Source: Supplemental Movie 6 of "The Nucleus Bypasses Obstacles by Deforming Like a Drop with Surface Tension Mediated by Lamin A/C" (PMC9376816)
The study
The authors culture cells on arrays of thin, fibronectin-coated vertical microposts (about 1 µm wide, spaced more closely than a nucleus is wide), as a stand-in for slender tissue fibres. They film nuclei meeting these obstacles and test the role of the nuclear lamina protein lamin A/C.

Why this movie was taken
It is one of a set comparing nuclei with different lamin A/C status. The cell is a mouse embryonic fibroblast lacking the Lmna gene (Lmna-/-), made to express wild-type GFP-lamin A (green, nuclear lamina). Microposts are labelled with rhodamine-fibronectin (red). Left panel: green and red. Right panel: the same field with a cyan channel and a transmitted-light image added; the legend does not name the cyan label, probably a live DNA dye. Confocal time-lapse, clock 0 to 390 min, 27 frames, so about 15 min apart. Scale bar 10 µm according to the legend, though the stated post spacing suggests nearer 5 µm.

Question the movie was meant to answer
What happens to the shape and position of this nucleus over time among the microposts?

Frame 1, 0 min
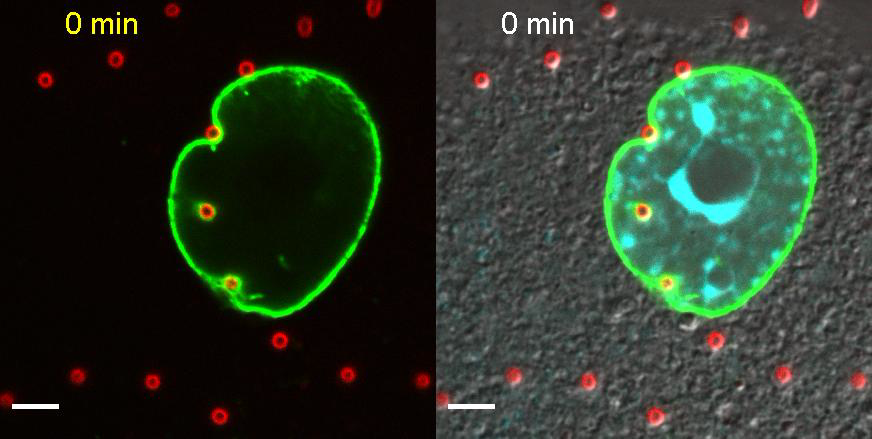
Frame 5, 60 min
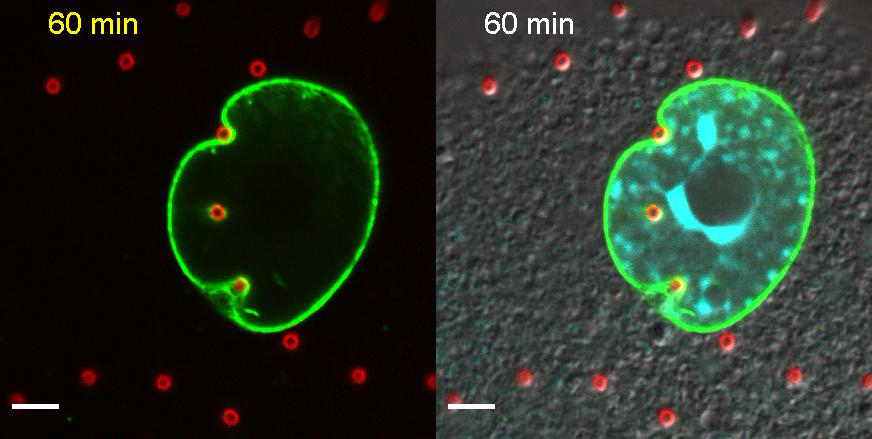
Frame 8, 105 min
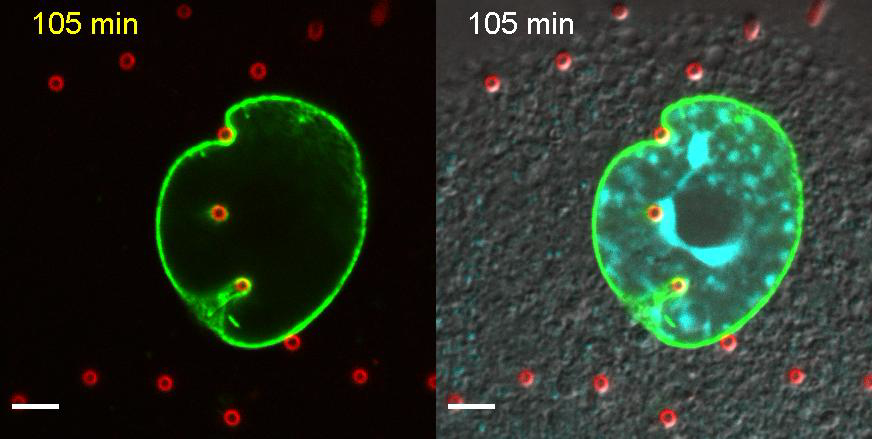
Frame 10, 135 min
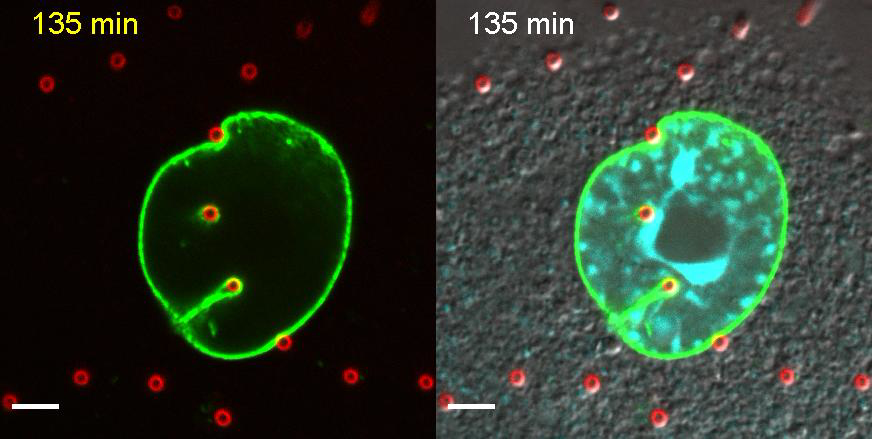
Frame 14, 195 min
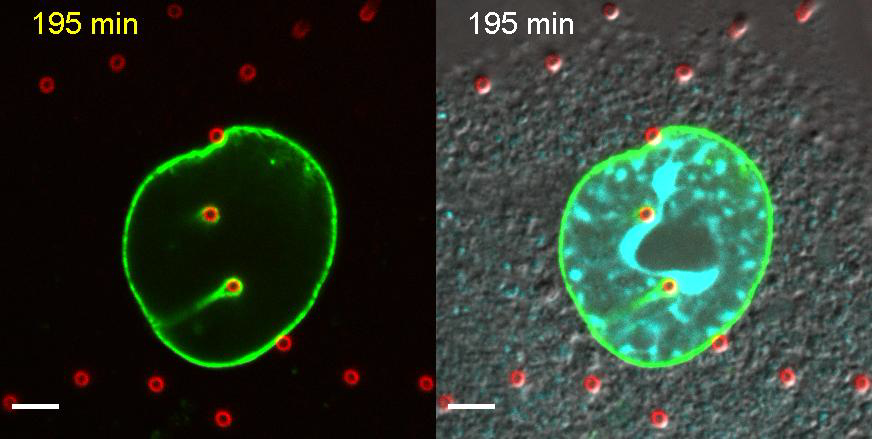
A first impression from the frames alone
One post makes a full passage through the nuclear outline, and entry and exit look different. Frames: the lower post starts just inside the leading flank. It stays joined to that rim by a long lamin seam until about 195 min and is then an isolated lamin ring. It reaches the trailing rim at about 345 min and is outside at 390 min, leaving a small kink. Entry leaves a crumpled patch and an hours-long seam; exit takes only a few frames and shows no seam. Inference: a post encircled in one plane that enters one side and leaves the other without a lasting gap is most simply a blind pocket open at one face. A true tunnel would need membrane fusion on entry and scission on exit. The asymmetry suggests that leading-side envelope is pushed together into surplus folds, while trailing-side envelope is under tension and slips off.

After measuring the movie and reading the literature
Post crosses nucleus: seam in, none out
In one filmed nucleus, a thin post seems to travel right through, leaving a long fold on the side it came in by and no fold where it left. The source paper pictures this same event and explains such passages as nuclei sliding over the tops of posts.

What could not be tested comes first: this nucleus has no z-stack and no import reporter, so whether the post sat in a blind pocket, and whether the envelope stayed closed, is inferred.

The sequence itself is real, once, in one nucleus and one plane. In the post's frame the leading rim moves from 20 to about 120 px away while the trailing rim closes from 171 to 15 px, and the post is outside at 375-390 min (about 0.10 µm per px). A lamin seam joins post to leading rim until about 180-195 min, then parts from the rim and shortens. No seam forms towards the trailing rim, and a kink remains. The post does not bend (within 0.8 px), and sharpness of posts and rim is steady through seam loss and exit.

Several measurements narrow the account. Entry precedes the film. The second internal post shows no seam to the rim. A crumpled patch also forms where there is no post, and the trailing flank is wrinkled early. Exit slows in its last frames and lamin thickens beside the post, so it is not a simple slip.

In Movie 1, a nucleus with another envelope marker, 7 posts indent and leave. No exit of 7 has a trailing seam, and 6 of 7 have a fold on the leading or flank side. But none of the 7 shows the detached ring followed by exit through the rim; most leave from a fold or notch that is still open. So the polarity repeats in a second nucleus, while the complete passage does not.

Plain geometry accounts for the polarity: an indenting post leaves a wake between itself and the front edge, whose walls meet as a fold, while behind it only a shrinking strip of nucleus remains. The paper supplies the rest. It states that nuclei slid over post tops, which gave the appearance of posts passing completely through in lower planes, shows z-slices (Fig S1B), and likens the closing fold to an oil drop's wake. Fig 6C's third row pictures this event, with the seam arrowed and the exit kink visible.

Left as new is only an explicit entry/exit comparison from two nuclei. Front slack and rear tension are untested and partly contradicted. The nearest other paper opened, PMC8730821, already describes surplus lamina stored in folds. Z-stacks across many passages, with an import reporter, would settle the route.

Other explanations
1. Slack at the front and tension at the back (first reader): about 10% as a needed extra cause. Tension was never measured. For: crumpled patch at the entry site. Against: crumpling without a post, wrinkles on the trailing flank, slowing and lamin thickening at exit.
2. Sideways escape: the fold stays open below or above the plane, and the lobe behind the post is withdrawn round it, with no passage over the top. About 12%. For: this is what most Movie 1 exits look like. Against: in Movie 6 the ring is closed and detached in-plane for about 2 h before exit.
3. Through-height tunnel with membrane fusion, then scission: under 5%. For: isolated ring in this plane. Against: no visible gap or herniation at 15 min spacing; but a brief rupture cannot be excluded without a reporter.
4. Focus change makes the seam fade or hides an exit seam: about 5%; post and rim sharpness stable over those frames.
5. Post bending aside: under 2%.

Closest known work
PMC9376816 (source, opened; text to offset 36,000 plus keyword passages): nearest known. Same event, seam and over-the-top explanation. What is left: an explicit entry/exit comparison, from two nuclei.
PMC8730821 (opened by keywords): excess lamina area stored in folds, and indentations possible at constant area and volume. No post passage or entry/exit comparison in the passages read.
PMC10308086 and PMC12910434 (abstract openings only, not opened): excess lamina area and drop model; obstacle exit not mentioned there.

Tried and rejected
Automated listing of posts inside the Movie 1 nucleus failed early because cytoplasmic GFP inflated the mask (8,000-13,000 px); exits were counted by eye from fixed-post montages instead. A late focus shift was suspected from area and background but post and rim sharpness did not support it. Crumpling as a mark of entry: rejected. Movie 1 as a repeat of the whole isolated-ring passage: rejected, 0 of 7. Five literature queries returned no separate report of entry/exit asymmetry.

